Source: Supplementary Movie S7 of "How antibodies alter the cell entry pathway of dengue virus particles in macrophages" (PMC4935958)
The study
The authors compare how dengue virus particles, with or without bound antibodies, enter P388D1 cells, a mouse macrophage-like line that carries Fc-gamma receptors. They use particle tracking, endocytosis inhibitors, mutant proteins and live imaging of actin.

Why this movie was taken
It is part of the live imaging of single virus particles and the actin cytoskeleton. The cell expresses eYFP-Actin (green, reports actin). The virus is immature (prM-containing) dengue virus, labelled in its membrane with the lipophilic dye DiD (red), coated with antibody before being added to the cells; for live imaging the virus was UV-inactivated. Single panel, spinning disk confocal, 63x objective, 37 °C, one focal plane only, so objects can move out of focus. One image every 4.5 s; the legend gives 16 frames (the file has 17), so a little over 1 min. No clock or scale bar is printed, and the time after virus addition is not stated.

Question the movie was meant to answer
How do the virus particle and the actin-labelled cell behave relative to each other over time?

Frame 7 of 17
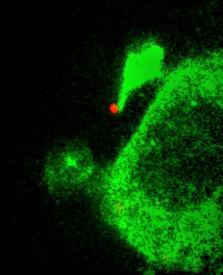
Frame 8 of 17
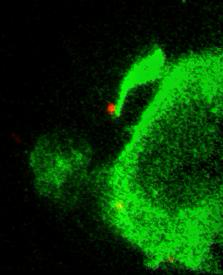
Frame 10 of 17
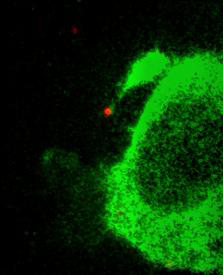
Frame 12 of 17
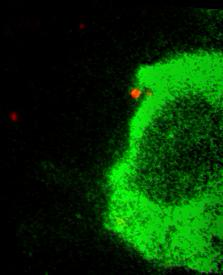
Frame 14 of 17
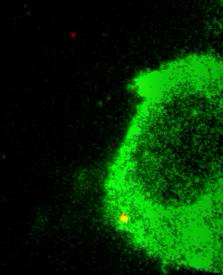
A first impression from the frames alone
Hold, then snap: the particle makes its largest inward step after visible actin around it has retreated. Seen: the finger thins to a faint eYFP-Actin thread (frame 10), then to haze (frame 11), while the particle stays out in the bay. In the next 4.5 s it makes its largest step, into the notch beside the cortex, when the dense actin has already withdrawn. A particle riding on retracting actin should move with it. Inference: an actin-poor membrane tube may remain as a tether and recoil once its actin support disassembles, so tension would do the final retrieval. Known: membrane tethers pulled from cells can retract elastically. Local flow from the collapsing ruffle, or a thin out-of-plane actin core, could also explain the lag.

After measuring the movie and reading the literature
Virus particle lags, then jumps to the cell
In one filmed event, an antibody-coated virus particle trails behind as the bulk of a cell's actin finger pulls back, then jumps to the cell edge within one 4.5-second frame; a faint actin strand still leads to it just before the jump, so a tether emptied of actin is not shown.

What would decide this finding, a membrane marker imaged fast in three dimensions, is not in the file. The mechanism is therefore untested, and everything below concerns one event.

A macrophage ruffle sends a finger to an antibody-coated dengue particle, touches it at frames 7-9, then folds back. The first reader saw the particle stay out while actin withdrew, then snap in.

The step is real: 25 px between frames 11 and 12, the largest of twelve, against about 1 px of cell shift. The lag behind dense actin is real too: that gap is 2 px at frame 8, 27 px at frame 11 and 3 px at frame 12.

The rest is too strong. The particle is not held: it moves 10 px toward the retreating ruffle between frames 10 and 11. Over frames 9-12 it covers about the distance the dense edge covered over frames 9-11. Nor has visible actin gone. At frame 11 a faint strand lies between particle and ruffle, brighter than every outer-side pixel at matched distance from dense actin, at 6 of 6 points, and brighter than parallel lanes. It is largely gone at frame 12. Evidence against me: pixels in the bay or other structures can be as bright, and a gap of a few pixels is not excluded. The particle's DiD dips about 40% at frames 10-11, but its spot does not broaden and its brightness also varied before contact, so a tilt out of focus is only a possibility.

The best reading is ordinary capture and retraction by a thin connection still holding some actin, undersampled in one plane (about 0.55). A recoiling actin-poor membrane tether (about 0.2) and passive drift (about 0.2) both survive; the particle already moved 3-17 px per frame before contact.

It repeats in 0 of 2 informative movies: S8 shows failed attempts without such a jump, and S6 no clear retrieval. With one successful Type 2 movie, repetition is essentially untestable.

The paper prints the event as Fig. 5C, with the particle apart from the ruffle at 20.0 min and in the notch at 20.1 min, and says the protrusion pulls the particle back. I found no comment on a lag. The nearest mechanism in print is the F-actin-free tether between bead and filopodium tip (PMC6689027); actin can also retract ahead of a nanotube's tip (PMC13578904). The tether idea would be a new setting for a known mechanism, resting on one event and two frames.

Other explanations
R1. Actin-poor membrane tether recoiling under tension (first reader's idea). About 0.2. For: gap to dense actin reaches 27 px before the jump; tethers lacking F-actin between bead and filopodium tip exist (PMC6689027); actin can retract ahead of the tip in a pulled nanotube (PMC13578904). Against: strand not actin-free in f11; no membrane marker. The paper says DiD membrane stain and eYFP-Actin overlap (Fig. S8), but one static epifluorescence cell cannot exclude a transient tube. G-actin in a tube could also give faint eYFP signal, so the strand does not exclude an F-actin-poor tether (inference).
R2. Released or loosely held particle carried by diffusion or flow into the notch. About 0.2. For: before contact it already moved 3-17 px per frame and about 41 px net; free S6 particles step 12-21 px at the 90th-95th percentile, with a different zoom and possible mislinks. Against: a faint particle near (74-81, 25-35), about 80 px away, moved only 1-7 px between f10 and f12, though it may be stuck; motion is toward the retreating ruffle.
R3. Identity swap at f12. About 0.05. For: 1.8-fold brighter, two spots. Against: no red spot remains at the f11 position; f12 brightness equals f4-f7.
Surfing on actin retrograde flow is unlikely: taking the paper's 5 um start distance against 39-43 px (about 0.12 um/px, inferred), the step is about 3 um in 4.5 s, roughly 40 um/min against 2.2 um/min for HPV-16.

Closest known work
Nearest: PMC6689027 (opened). Beads pulled from filopodia; 'membrane tether lacking F-actin between the bead and filopodium tip'; after SMIFH2, actin leaves the tip and a tether keeps the bead. Same: cargo kept by a tube without F-actin. Differs: HeLa, optical trap, no virus, no macrophage. Left as new: only the setting (spontaneous capture of an antibody-coated virus), from 1 event, and unproven.
PMC13578904 (opened): in pulled axonal nanotubes, hardly any actin between retraction front and tip; an empty tube pulls by membrane tension. Differs: axons, trapped beads.
PMC4935958 (source, opened): same event, retrieval by protrusion; no lag described.
PMC8960877 (opened): F-actin can fill extracted tethers, which pull and buckle.
PMC3791455 (opened): macrophage filopodia stay bound to E. coli after retracting, then a lamellipodium lifts it; cites Kress 2007 on filopodia as phagocytic tentacles (not opened). No inward snap.
PMC2518865 (opened): HPV-16 carried by retrograde flow at 2.2 um/min, far slower.

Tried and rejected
Drift: about 1 px in f11-f12, rejected as cause; the phase correlation in a check had no control and was not relied on. Repeated frames: none. Red bleed into green as the source of the haze: rejected, free particle in f4-f5 has G=7. Threshold-bottleneck connectivity: failed its positive control (f7-f8), discarded. Distance-matched strand test: run with f10 as positive control and f5 as pre-contact control; clear against the outer side, not against all structures. Defocus: spot width did not broaden, so not established. S6 search: 2 hits, viewed, neither a protrusion retrieval. S8: thin actin fingers near the particle at f98-102, no jump. Seven literature searches gave no direct match for an actin-free tether in virus capture in the titles and openings returned.

